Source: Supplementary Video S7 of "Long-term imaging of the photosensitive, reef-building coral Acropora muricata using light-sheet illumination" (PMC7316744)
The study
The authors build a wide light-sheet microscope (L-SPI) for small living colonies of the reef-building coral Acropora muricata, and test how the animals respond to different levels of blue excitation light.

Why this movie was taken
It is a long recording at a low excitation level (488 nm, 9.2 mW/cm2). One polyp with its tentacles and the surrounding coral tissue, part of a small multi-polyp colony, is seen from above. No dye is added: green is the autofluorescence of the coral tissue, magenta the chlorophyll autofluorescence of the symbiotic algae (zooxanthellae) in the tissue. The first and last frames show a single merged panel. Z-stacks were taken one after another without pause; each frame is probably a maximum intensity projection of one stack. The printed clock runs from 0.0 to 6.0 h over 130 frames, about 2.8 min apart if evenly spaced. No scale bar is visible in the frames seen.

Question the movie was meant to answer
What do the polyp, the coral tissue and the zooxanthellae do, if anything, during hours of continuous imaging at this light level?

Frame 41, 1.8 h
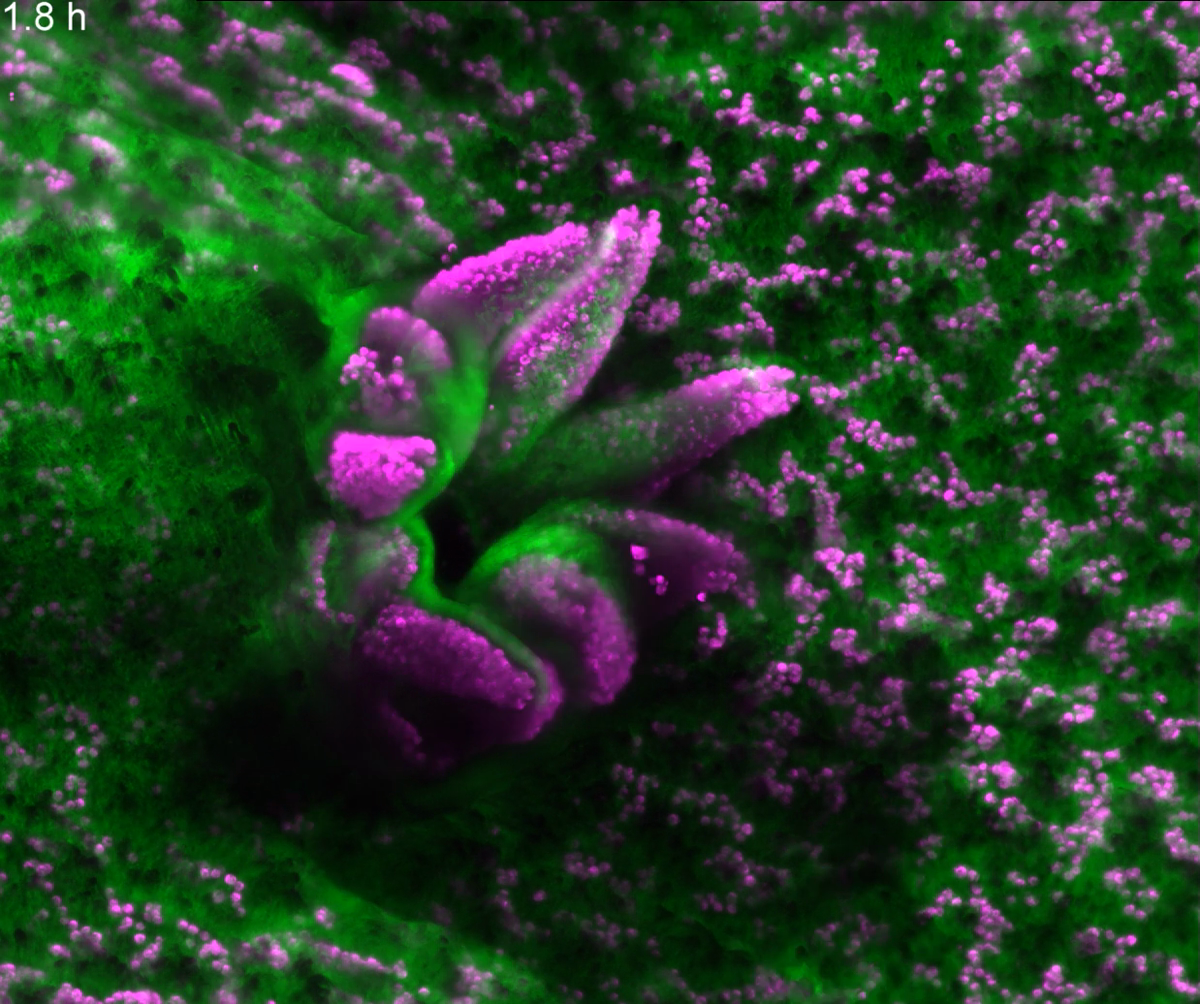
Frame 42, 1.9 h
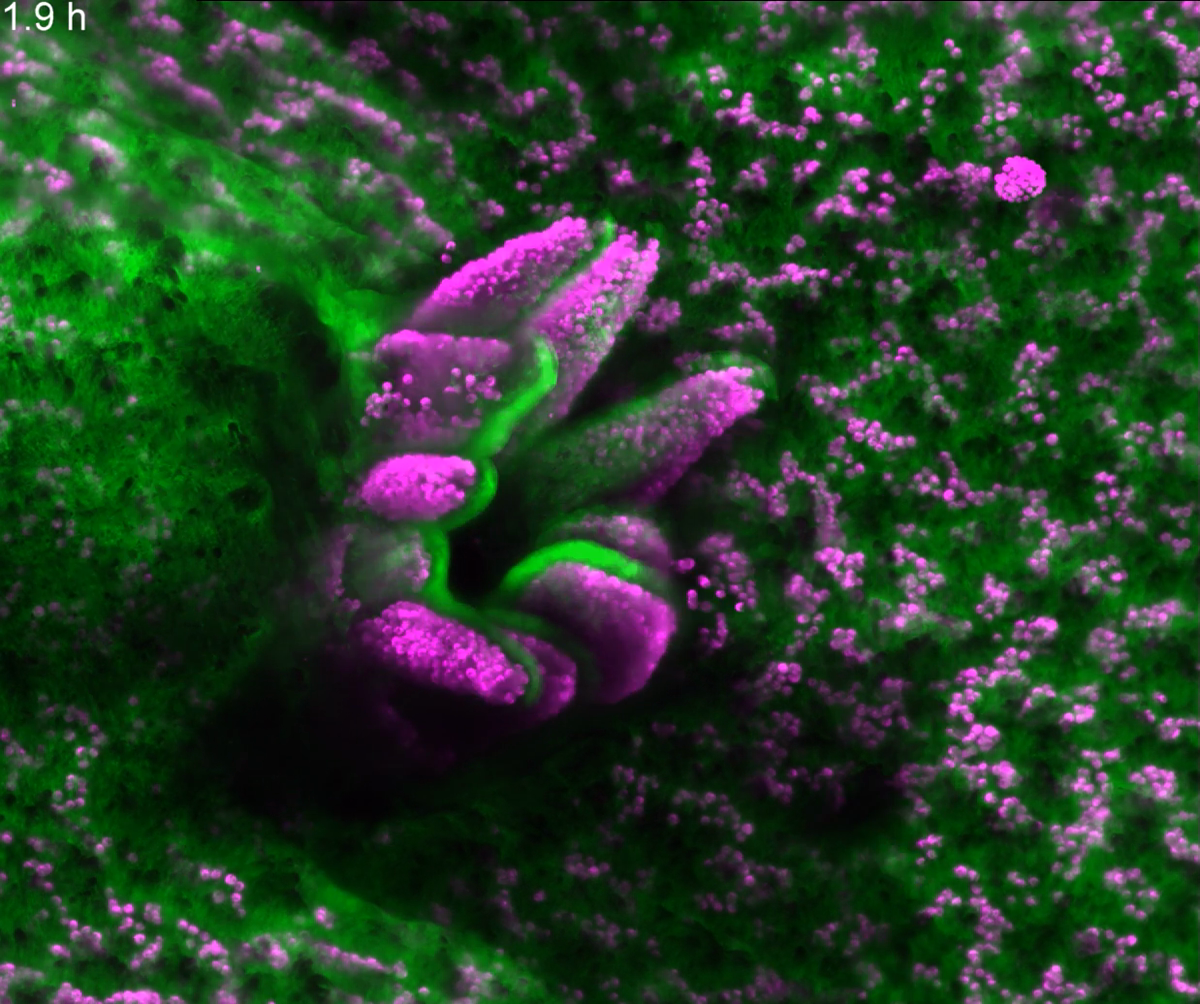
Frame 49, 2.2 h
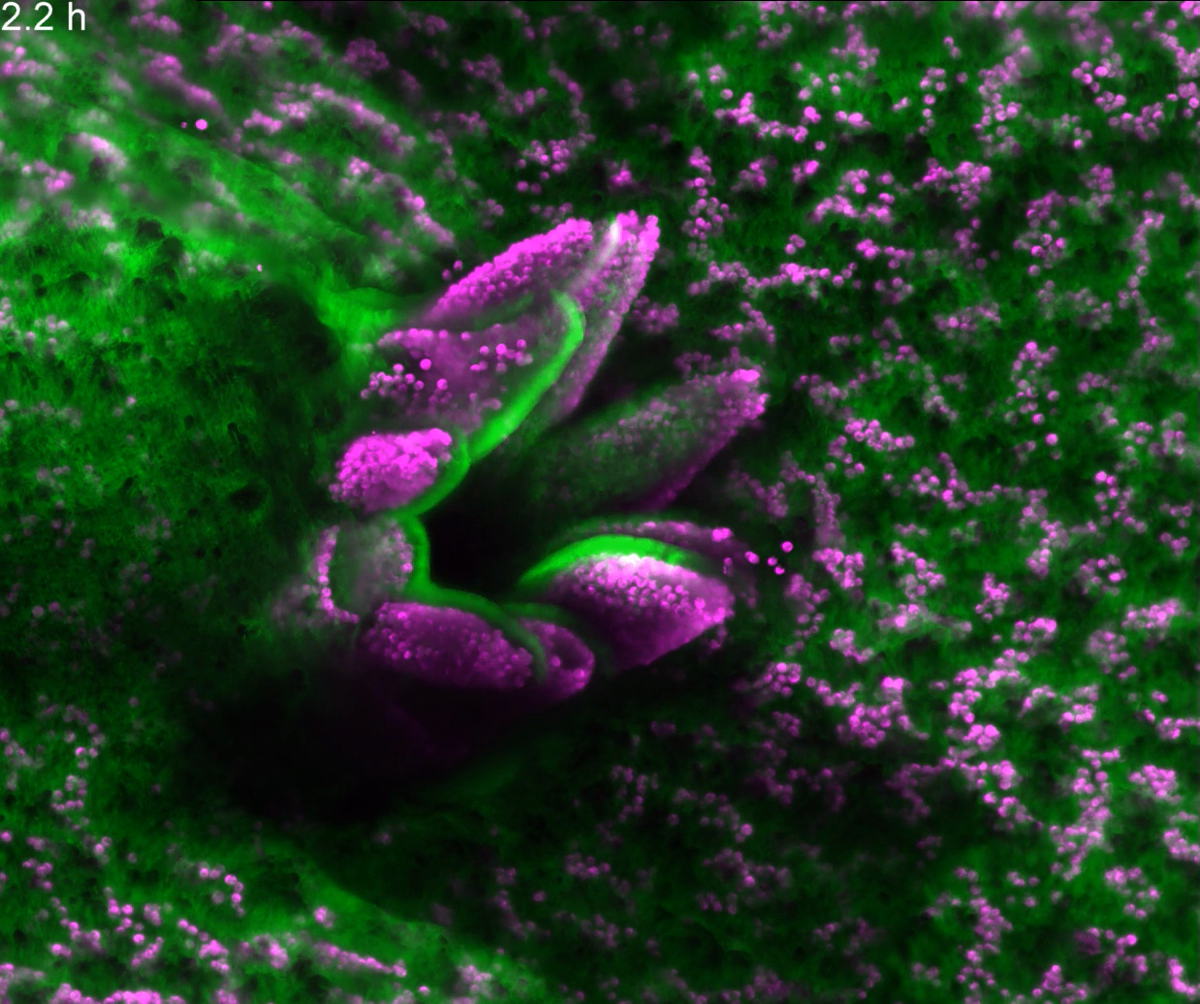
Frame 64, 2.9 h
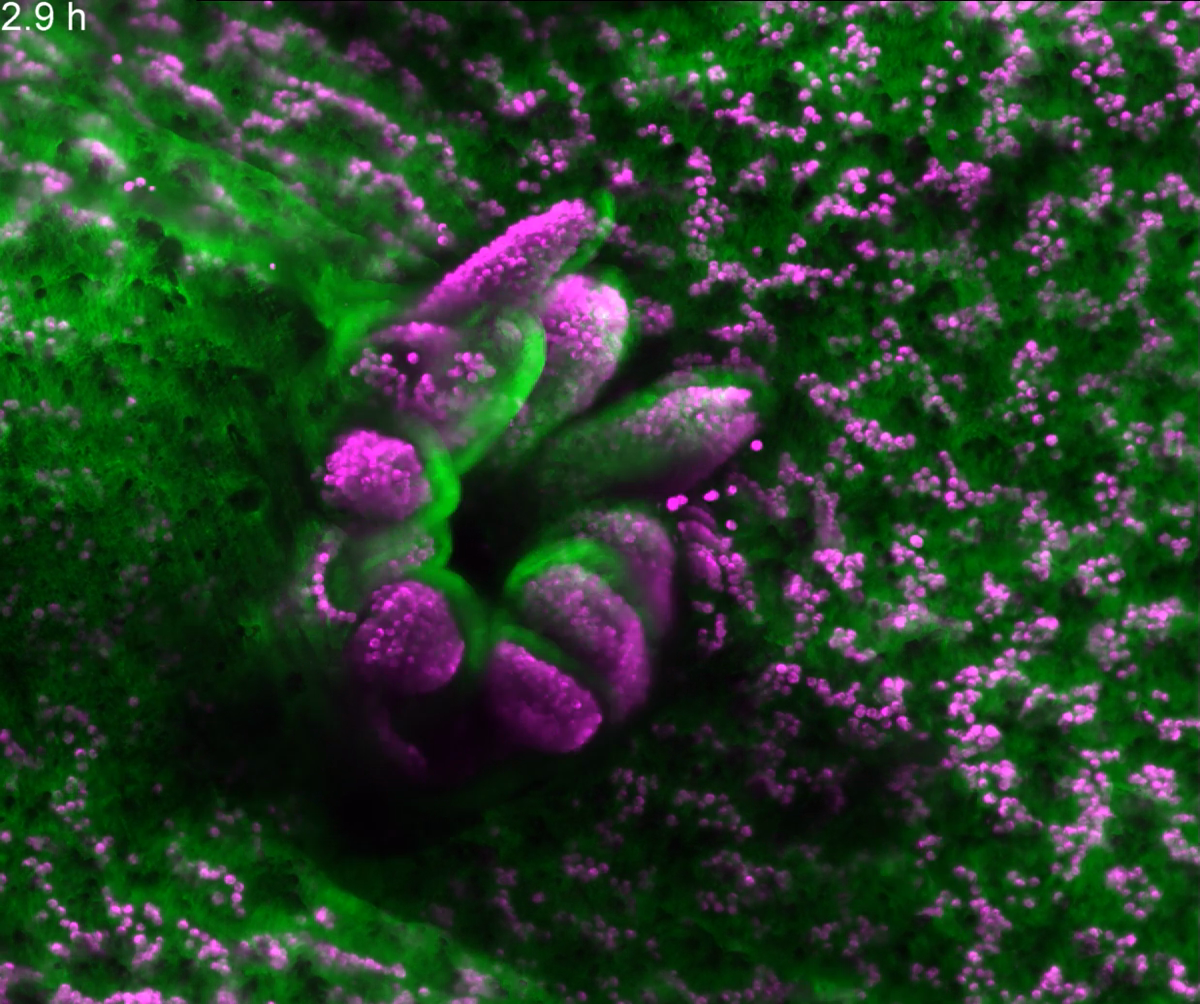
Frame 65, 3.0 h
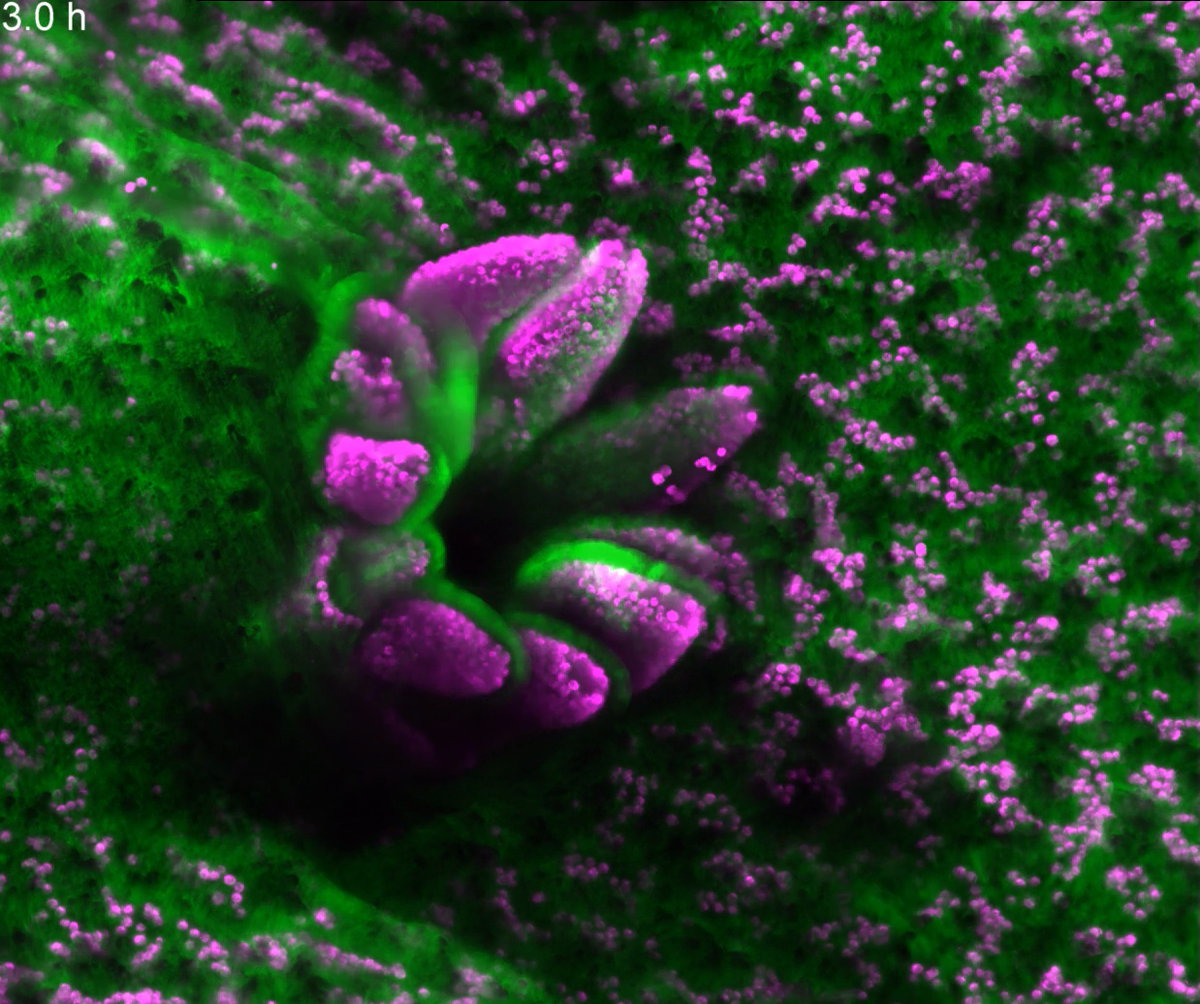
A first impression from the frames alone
The most active part of the crown seems to follow the position of the loose particle strand. Seen: particles lie near the broad curling tentacle at about 1.2-2.2 h, while it and the tentacle behind it flex. They sit beside the longest tentacle from about 2.5-4.8 h, when it repeatedly collapses and re-extends (2.7, 2.8, 3.0, 3.4, 4.0 and 4.8 h). At 5.1 h particles lie close to the tip of the tentacle beside the longest as it rounds to a stub; that tentacle then contracts several more times while particles remain on that side. Inference: touch or chemistry from mucus-bound algae may trigger local withdrawal, as in cleaning or food handling, which would explain local contractions without a light trigger. Reverse causation is possible, because tentacle movement stirs the strand. The broad upper tentacle also folds with no particles near it.

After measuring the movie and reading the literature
Coral tentacle twitches not shown to follow algae
In one coral polyp, loose algal cells hang beside tentacles that suddenly shorten and re-extend, but the longest tentacle shortened about as often with the cells farther away (6 of 54 frames) as near (7 of 47), so a trigger is not shown, though a weak one cannot be excluded.

The decisive tests, placing beads or mucus on single tentacles and imaging with depth, faster, and with a dark control, cannot be run on this movie. What follows is timing and position in one polyp.

Over six hours under weak blue light the polyp stays open while single tentacles collapse to stubs between stacks 2.8 minutes apart and re-extend within one to several frames. Bright bodies the size of single zooxanthellae drift between them as a loose constellation. Their identity and any mucus holding them are inferred.

The first reader proposed that activity follows this strand. The ingredients are real: the longest tentacle (L) contracts 13 times, seven of them in frames 54-106, when the strand lies at its flank.

The link is not shown. L contracts in 7 of 47 frames with the strand within 60 px and 6 of 54 with it farther away (p=0.77). Circular shifts give p=0.22, or 0.70 for the automatic event list. The strand does not approach beforehand (p=0.94). L's first full collapse, at frame 46, precedes the strand's move. The curling tentacle shows no distance dependence (p=0.95).

Some measurements lean the other way. At 50 px the L rate is 6 of 34 against 7 of 67. Within frames 54-106 events come at shorter distance (42 against 57 px, untested). The upper neighbour gives p=0.05, uncorrected, though seven of its eight events have no tracked body within 60 px. The test catches an eight-fold effect 84% of the time, a four-fold one only 57% and a two-fold one 24%, so a weak trigger stays open. Stirring by the tentacle is mixed: the strand's shift exceeds its ordinary size at 6 of 11 L events, but not at the large collapses 46, 60 and 62.

Contractions largely independent of the strand fit best (about 0.6). Five of seven folds of the particle-free upper tentacle fall within one frame of a curling event (p=0.03, partly hand-listed), but four of nine curling events have no such partner, and L follows neither the upper tentacle (p=0.085) nor its neighbour's events (3 of 8, p=0.79). There is no single crown rhythm. In video S2, three single-tentacle deformations were seen by eye with no strand nearby.

The parts of the paper examined mention neither the twitches nor the particles; Supplementary Fig. S3 was read only as a legend. The nearest opened paper reports particle-induced polyp retraction in Stylophora. Nothing new is established here.

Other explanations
1. Local touch or chemical trigger from the bodies, about 0.15. For: 7 of 13 L events in frames 54-106; 6/34 vs 7/67 at 50 px; N p=0.05. Against: no approach before L events (p=0.94), first collapse before the move, C p=0.95. Needed test, not run: bead or mucus placement.
2. Reverse causation, the tentacle stirs the strand, about 0.10. For: the strand's shift exceeds the ordinary median (21 px) at 6 of 11 L events tested (25, 40, 22, 60, 36, 65 px). Against: 5 of 11 are below it, including 13, 14 and 2 px at the large collapses 46, 60 and 62; the main relocation at 53-54 has no L contraction. Mixed.
3. Accumulating light or handling raises activity late and gives a shared time trend, about 0.10. For: L and N both become more active after about frame 58 (N 0 of 8 before). Against: the paper reports no light stress at this level. Not testable here without a dark control.
4. Imaging artefact making the contractions, about 0.02: drift, duplicates and the gain step checked. Projection still limits every distance.
Remaining 0.03: unlisted causes.

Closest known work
Nearest opened: PMC8795188 (passages read). Stylophora pistillata; added sediment or microplastic almost doubles the proportion of retracted polyps in the first hour, with mucus strings and tentacle inspection. Same: particles, mucus, retraction. Differs: inert added particles and whole polyps scored hourly. What would be left as new, single-tentacle responses to the coral's own loose algae, is not established here.
PMC7287070 (passages opened): GLWamide peptides contract isolated tentacles and polyps of Euphyllia ancora; no particles and no spontaneous time course in the passages read.
PMC4262390 (passages opened): Acropora muricata and A. selago expel algae without heat stress; no behaviour in the passages read.
PMC4740404 and PMC12377810: search abstracts only, on mucus release in Lophelia and rhythmic pulsation in pulsating corals.

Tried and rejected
Frame-difference activity as a contraction detector: found no L peaks although L collapses are plain, so tip kymographs were used. The same measure missed visible events in S2 and found only one S2 peak (frame 53); not used as negative evidence. First particle detector picked up algae in tentacle tips; threshold raised, early frames rescaled, strand position followed. L list curated by eye because automatic tips fail in some late frames; both lists give no significant closeness. After frame 117 the strand is not tracked as one object. One crown-wide rhythm rejected: N and L coincide in 3 of 8 (p=0.79) and D does not follow L (r=-0.06).

